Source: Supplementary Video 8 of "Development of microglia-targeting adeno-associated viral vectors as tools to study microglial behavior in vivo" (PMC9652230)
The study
The authors build AAV vectors designed to express genes in mouse microglia, using a putative Iba1 promoter plus target sites for microRNAs miR-9 and miR-129-2-3p, and test them in several brain regions and for live imaging.

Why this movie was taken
It tests whether the vector can be used to express a working calcium indicator. AAV9 carrying G-CaMP7.09 (brighter when intracellular calcium rises) was injected into the mouse cerebellum; at least one week later, acute sagittal cerebellar slices were filmed in the granule cell layer by spinning-disk confocal microscopy at room temperature. Single panel in pseudo-color: cold to hot colors mean low to high fluorescence. ATP was bath-applied twice during the recording (100 µM in the methods); the times of application are not given in the legend. Images were acquired every 2 s and play 60 times faster than real time. The file repeats frames (600). No scale bar is stated.

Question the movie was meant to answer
Do the G-CaMP signal and the shape or position of the labelled structures change over the recording, and if so, when and where relative to ATP?

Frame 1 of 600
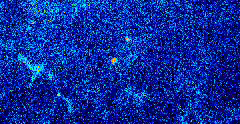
The labelled cells here should be microglia of the cerebellar granule cell layer, resident immune cells whose branched processes run among densely packed, unlabelled granule neurons. The vector's putative Iba1 promoter and microRNA target sites are meant to confine G-CaMP7.09 to them, although this movie carries no independent identity marker. In other work, resting microglia keep cytosolic calcium low and sense extracellular ATP, a signal of injury and activity. P2Y receptors coupled to phospholipase C release calcium from the ER through IP3, P2X channels admit it from outside, and Gi-coupled P2Y12 steers process extension. Bath ATP will therefore test whether the expressed indicator reports such a rise, and whether the processes move.

At the start, calcium appears low. One cell shows a weakly fluorescent body with a few short, tapering processes, and a thin curved fragment nearby is probably a process crossing the optical plane. Other faint patches may be dim or out-of-focus cells. Two compact bright spots could be small calcium-rich or strongly expressing structures, but autofluorescent granules are equally plausible; a response to ATP would help decide. The enlarged region barely rises above detector noise, so any quiet cells there cannot yet be distinguished from unlabelled tissue.

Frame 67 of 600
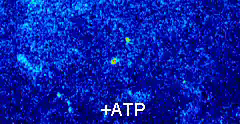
The branched cell spends most of the first two minutes at low calcium, but it fires one spontaneous transient before any ATP. About 34 s in, its body and fork brighten together for about 6 s, and a thin beaded process lights up from the fork to a small structure near the lower edge. The shared timing and almost continuous path make that lower structure probably a distal part of the same cell. In awake mouse cortex only a small subset of microglial bodies and processes show spontaneous transients [PMC7402678]; slicing damage or ATP leaking from injured neighbours could promote one here, but that is a guess.

ATP has been marked since about 2 min, 12 s before the current frame. The cell is only marginally above baseline now and keeps its outline, so no clear response has begun. That is not evidence against purinergic signalling: bath ATP must first diffuse into the slice, where ectonucleotidases probably degrade some of it.

The two compact spots stay bright in place and do not join the spontaneous transient, which fits autofluorescent granules or debris better than signalling cells.

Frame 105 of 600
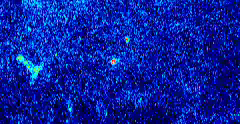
The branched cell, presumably a microglial cell, answers ATP with a large calcium rise, showing that G-CaMP7.09 works in it. The signal climbs steeply about 10 to 16 s after the previous frame, roughly 25 s after the ATP mark began. Body and forked branches brighten together, and a thin process beyond the body also lights up. The signal stays high for about 40 s with brief dips, then falls almost to baseline within several seconds. P2Y receptors probably release ER calcium through IP3, with possible P2X entry; pumping back into the ER and out of the cell, plus receptor desensitization, could end it. The cell still fluctuates modestly above its earlier baseline now.

The fork keeps its place and outline, so higher calcium is revealing existing branches rather than new growth. As the response continues, a separate small structure at the lower edge, off the process lit before ATP, flashes for a few seconds; the ATP label covered it before that. The two compact spots brighten only slightly and slowly, a drift that began before the cell's rise, and show no matching transient. That strengthens the autofluorescence or debris reading and argues against a focus shift as the cause of the cell's dimming.

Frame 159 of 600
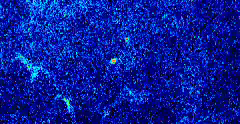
Calcium signalling continues after the first ATP response as brief, repeated rises rather than one sustained elevation. About 24 s after the previous frame, the branched cell's body and fork brighten together again to roughly half the height of the first response, for under 10 s, and a weaker rise follows about 20 s later. The cell then rests near baseline for about a minute before starting to brighten again now. Repeated IP3-driven ER release and refilling, with residual ATP or ATP from neighbouring cells, could produce such rises; the movie cannot separate these sources.

Two different structures near the lower edge are also active. The separate one seen flashing earlier becomes intensely bright for about 4 s, 84 s into the interval, while the branched cell is quiet, so it has its own trigger and may belong to another cell. The lower structure, at the end of the process lit before ATP, then brightens over the last several seconds, with a thin arm reaching back toward the fork. It shares the branched cell's current rise, as expected for one process.

The arm lies where the pre-ATP path lay, so it reflects calcium filling rather than growth. The compact spots show no matching rises.

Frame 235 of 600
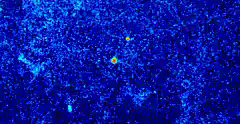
The branched cell finishes another calcium rise, then one small site on its fine process keeps firing alone. Two peaks come about 6 s and 22 s after the previous frame. In both, body and fork brighten while a thin process is traced from the fork to the lower structure, the same path as before ATP. This recurrence makes it likely that the lower structure is part of the same cell. The body and fork are back near baseline within about 10 s of the second peak and stay there.

A hot spot midway along that process then brightens again about 44, 70, 90 and 118 s into the interval, each time at almost the same place and mostly for under 15 s. Such repeated, isolated signals are probably local ER release or channel entry that fails to spread. Near 130 s a short segment closer to the fork appears where no signal was seen before; a process moving in and calcium filling a resting branch both fit.

The fork stays in place. One short segment of the lower structure is bright now. In the distant region a weak, diffuse brightening develops without a clear outline, possibly an out-of-focus process. The compact spots stay bright throughout.

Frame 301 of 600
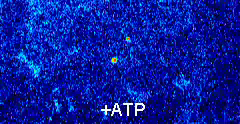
The hot spot on the fine process keeps firing, and twice the whole branched cell briefly joins it, all before the second ATP application, which is marked only now. Residual or locally released ATP, or cell-intrinsic activity, must account for these rises. The hot spot is bright for about 18 s starting some 14 s after the previous frame, again for about 25 s from near 56 s, and briefly near 98 s. Body and fork brighten for several seconds near 28 s and for a few seconds near 62 s, each time while the hot spot is already active. Calcium may spread from the fine process into the cell, but the order could also reflect a shared stimulus.

The return to the same site suggests a fixed calcium domain, probably local ER release or channel entry. Beside it, new segments appear between the fork and the lower structure and change arrangement, ending as a dim loop and a short strip. This looks like processes starting to move, though branches filling in turn could mimic it.

In the distant region a faint patch appears about 25 s into the interval and grows steadily larger, well before the mark. It may be a process tip entering the plane or an out-of-focus cell.

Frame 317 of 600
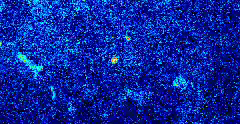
A second calcium rise is just beginning in the branched cell, about 32 s after the ATP mark and close to the delay of the first response, as expected if newly applied ATP is reaching its receptors. The cell stays close to its earlier level for most of that time. In the last few seconds its main process and fork brighten into a continuous strip, still far weaker than at the first peak, so this looks like an early stage of the rise.

The distant faint patch becomes clearer and more rounded, continuing an enlargement that began well before the mark. It therefore cannot be read as a response to this ATP application, although ATP may have added to it; a change in image grain during the interval makes small differences uncertain. A rounded, swollen process tip or an out-of-focus cell would both fit.

Below the fork, calcium is now highest in a short segment closer to the fork than the one raised at the mark. This could be a shift in activity along the process or slight movement; growth is not established. The compact spots brighten only slightly.

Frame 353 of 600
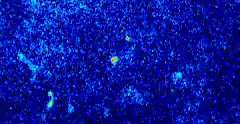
The branched cell's second rise peaks quickly and ends, confirming a weaker, shorter response to ATP than the first. Main process and fork are brightest about 4 to 6 s after the previous frame, nearly 40 s after the mark. They stay above half of that peak for only about 10 s, against roughly 40 s before, and return near baseline within about 20 s. The peak is little more than half the first. The thin process beyond the body lights up again, and the separate lower-edge structure and the hot spot on the fine process each flash within seconds of the peak. Recruitment of the same sites suggests a shared purinergic trigger. P2Y desensitization, incompletely refilled ER stores or less ATP reaching the cell could each limit the response.

Activity then shifts to the fine processes below the fork. Over the following minute separate segments move closer and brighten, until two strong sites are joined by a thin link. This delay argues against simple passive spread. Process movement is likely, but segments lighting in turn would look similar.

The distant patch stays rounded for about a minute, then shrinks and starts to shift toward the middle of the field. The compact spots stay put, so field-wide drift is unlikely.

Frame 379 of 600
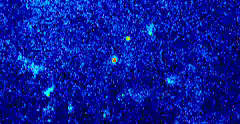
Some labelled processes now appear to move as well as signal, about two and a half minutes after the second ATP mark. The distant patch shifts gradually toward the middle of the field by roughly its own width, shrinking as it goes, while the compact spots stay fixed, so whole-field drift cannot explain it. Smooth displacement over some 50 s suggests a motile process tip rather than the cell body considered earlier, although movement through the focal plane could contribute. In other work, P2Y12 is crucial for ATP-dependent directed movement of microglial processes [PMC7769883], but the link is only a guess here.

Below the fork, the two strong sites lose their link within about 26 s and separate. The farther one fades, while the nearer one dims and broadens. Retraction or falling calcium in the joining segment could each produce this. The main process and fork stay near baseline, without a cell-wide response.

Beyond the upper compact spot, a new strand appears within about 8 s. Its far end advances for roughly 30 s, then the strand becomes shorter and wider. A process extending and then withdrawing would look like this; entry into focus or progressive calcium filling is also possible.

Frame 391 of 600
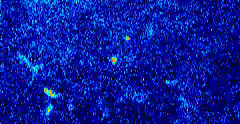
Calcium activity is again concentrated in the fine processes below the fork, about 3 min after the second ATP mark, and reaches its strongest level there so far. The nearer site first broadens into a rounded patch at modest signal, over about 8 s. Two strong hot spots then appear within it and persist as it narrows into a strip slanting differently from before. The early broadening suggests a process tip spreading and reshaping, but differently oriented branches filling with calcium or entering focus could look the same. The farther site stays weak until the last several seconds, then brightens, so it probably has its own local ER release or channel entry. The main process and fork stay near baseline, without a cell-wide rise.

The distant patch flattens into a strip within about 4 s, then weakens and shrinks, with little further displacement. This fits a thin, mobile process better than a cell body. The strand beyond the upper compact spot shortens and dims to a small remnant, so its earlier lengthening was not lasting growth within this plane. The compact spots stay fixed.

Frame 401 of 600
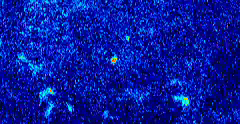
Calcium activity now recruits a second site in the distant region, 3 min 20 s after the second ATP mark. A thin curved process there, barely detectable at first, brightens within a few seconds and briefly tapers into a fine tail. Over the next 12 s or so the tail disappears and the curved end thickens into a broad patch with a strong hot spot. A process tip that enters the plane, retracts and spreads would look like this, although calcium filling a tilted or folded process already there remains possible. The neighbouring patch only flickers, so the two could be branches of one cell.

Below the fork, the nearer strip loses one of its hot spots and becomes an arch, with an arm curving back toward the farther site, while that site dims. The lower structure beside it brightens repeatedly. The main process and fork stay near baseline, so signalling remains local rather than cell-wide. The larger compact spot stays bright and in place; the upper one dims slightly without moving.

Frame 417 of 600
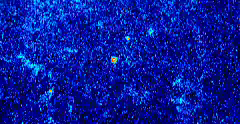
Calcium activity in the fine processes is now subsiding, nearly 4 min after the second ATP mark, while their visible shapes keep changing. In the distant region, the broad patch narrows over about 16 s as its hot spot shifts back along the process. It then becomes a long, thin, dim strand reaching toward the middle of the field, and breaks into faint patches within the last few seconds. A spread tip thinning as it extends could produce this, but falling calcium would also unmask a thin shaft, and the final loss could be movement out of focus.

Below the fork, the arch also thins. A straight strand briefly joins the nearer and farther sites, supporting the idea that they belong to one process, then fades to a single small hot spot. The separate lower-edge structure that flashed during both ATP responses flashes again for a few seconds, so it can fire without a new ATP mark. The main process and fork stay in place near baseline, without a cell-wide response, and the compact spots do not move.

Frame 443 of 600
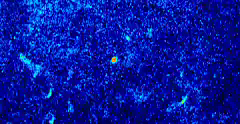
Local calcium signalling returns in the distant region about 4 min 45 s after the second ATP mark, so the earlier subsidence was only a lull. The faint patches there resolve into a short slanted process that brightens over about 18 s, peaks about 26 s after the previous frame, then dims partly as it narrows. Its hot spot barely moves, which favours repeated ER release or channel entry at one site. A dim side arm is visible now, but growth and calcium filling look alike. The neighbouring patch fades as a small spot appears beyond it, farther from the hot process; a moving tip or two branches active in turn would both fit.

Below the fork, the single hot spot gives way to a slanted strip within about 18 s, which later shortens into a curve. Another small structure near the lower edge, where little was visible earlier in the movie, brightens early in the interval and stays visible, possibly a process that has moved into view. The main process and fork stay in place near baseline, with no cell-wide rise. The compact spots keep their positions, arguing against field-wide drift.

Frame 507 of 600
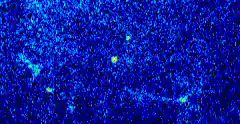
Calcium signalling keeps returning to the same places in the fine processes, nearly 7 min after the second ATP mark. In the distant region, the slanted process rounds up within about 20 s, then widens into a branched patch whose centre hardly moves. This looks like a branch point with arms filling or reshaping around it. A separate segment toward the middle of the field brightens about 86 s into the interval, is strongest over the next 20 to 30 s and is gone now, while a faint strand runs from the hot patch to a dim patch visible there since the start. The strand supports the idea that these are parts of one cell, though extension and calcium filling remain indistinguishable.

The branched cell makes only one weak, brief rise, strongest in the fork, about 26 s into the interval. A thin new segment then shows for a while between its fork and the compact spots, and fades. Below the fork, the nearer site fades, returns as a curve, then contracts into a hot spot strongest about 106 s in and weaker now, probably local ER release or channel entry. The small structure at the lower edge has faded by mid-interval, so these sites are not locked together.

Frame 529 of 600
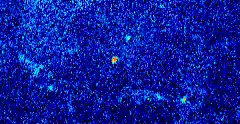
Calcium activity stays low and local, about 7.5 min after the second ATP mark, with the same sites still active. In the distant region, the branch point dims slightly over about 20 s as its short arms fade, then recovers as a compact hot spot that has barely moved. Repeated ER release or channel entry at a fixed site fits this better than a travelling process tip. The thin strand linking it to the dim patch remains faintly visible for most of the interval, further supporting one branched cell. A segment along the strand brightens in the last few seconds while the stretch beside the hot spot fades, so signal along the strand is uneven.

Below the fork, the nearer hot spot flickers in place for about 30 s and then falls, probably as calcium is cleared. The lower structure rises only weakly and briefly. The main process and fork stay stationary near baseline, so neither a cell-wide response nor lasting extension or retraction is evident there.

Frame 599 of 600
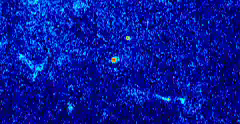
Local calcium activity persists to the end, about 10 min after the second ATP mark, with no further cell-wide rise. In the distant region, the hot spot never goes dark but weakens slowly by about a quarter, with a shallow dip about 45 to 60 s into the interval and a partial recovery, at almost the same place. ER stores or channels held active at a fixed site would behave this way. A strand from the hot spot toward the dim patch is visible for most of the interval, and now it is brightest partway along. This supports one continuous process and makes the earlier reading of a separately moving tip at this site less secure.

Below the fork, the nearer site dims within about 25 s and is lost over the next minute or so, while the lower structure stays faint and nearly steady. The main process and fork remain in place near baseline, their arms simply clearer now, so lasting growth is not shown. Overall, the two strongest sustained calcium rises followed the two ATP marks, the second more weakly, whereas the smaller cell-wide rises and the later fine-process signals cannot be tied to ATP alone.

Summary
The labelled cells are presumably cerebellar microglia expressing G-CaMP7.09. In other work, ATP raises microglial calcium through P2Y-driven ER release and P2X entry, and steers processes through P2Y12.

The branched cell fired one brief transient about 34 s in, before ATP, that lit a thin process from its fork to a structure near the lower edge. About 25 s after the first ATP mark began (2 min), its body and fork brightened together for roughly 40 s, then dimmed, probably as calcium was cleared and receptors desensitized. Smaller, briefer rises followed, including one near 4 min at about half that height and one near 5 min 40 s, while a hot spot on the thin process fired repeatedly. After the second mark (10 min), the cell made a weaker, shorter rise, peaking nearly 40 s later.

From about 11 min to the end (20 min), activity was mainly in fine processes below the fork and in a distant region, where segments lit, shifted and changed shape while the main process stayed near baseline in place. Two steadily bright compact spots kept their positions and showed only slight, slow brightening around ATP, so they are probably autofluorescent granules or debris.

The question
Largely answered. The G-CaMP signal clearly changes: the largest rise falls between frames 68 and 95, and a weaker one between frames 315 and 326, each following an ATP mark. However, whole-cell rises around frames 18, 117, 170, 249 and 266 came without a new mark, the first before any ATP, and there is no vehicle control. Not all activity can be tied to ATP.

The fork holds its place from frame 1 to 599. Fine structures change shape and position, a little between the two applications (new segments from about frame 222, a distant patch from about frame 248) and much more after the second. The distant patch moves by about its own width between frames 353 and 379 while the compact spots stay fixed. Process movement is therefore likely and fits the authors' description of motility greatly enhanced after the second application, but calcium filling or focus change could contribute.

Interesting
1. The second ATP response was little more than half as high and about a quarter as long. This could mean P2Y desensitization, incompletely refilled ER stores or less ATP reaching the cell; the second mark was also shorter (about 32 s against 48 s). I am fairly sure of the difference in this one cell, but not of its cause. Varying the interval at a fixed dose, with a vehicle control and store-refilling or receptor blockers, would test it.

2. Calcium returned repeatedly to nearly fixed sites in fine processes, mostly without a cell-wide rise: at a hot spot below the fork between frames 168 and 284, and at the distant site from about frame 424 onward. These could mark local release or entry domains. I am fairly sure of the recurrence, less so of the mechanism. IP3-receptor block, calcium-free bath and apyrase would separate ER release, entry and ambient ATP.

3. Process-like structures appeared and reshaped mostly after the second mark, including a strand beyond the upper compact spot that lengthened for about 30 s and then shortened (frames 356 to 383). ATP may have promoted motility, but the distant patch began enlarging before the second mark, so a delayed effect of the first dose or spontaneous surveillance is also possible. My confidence in some movement is moderate, in ATP as its cause low. A calcium-insensitive fluorescent marker, z-stacks and a P2Y12 antagonist would test it.

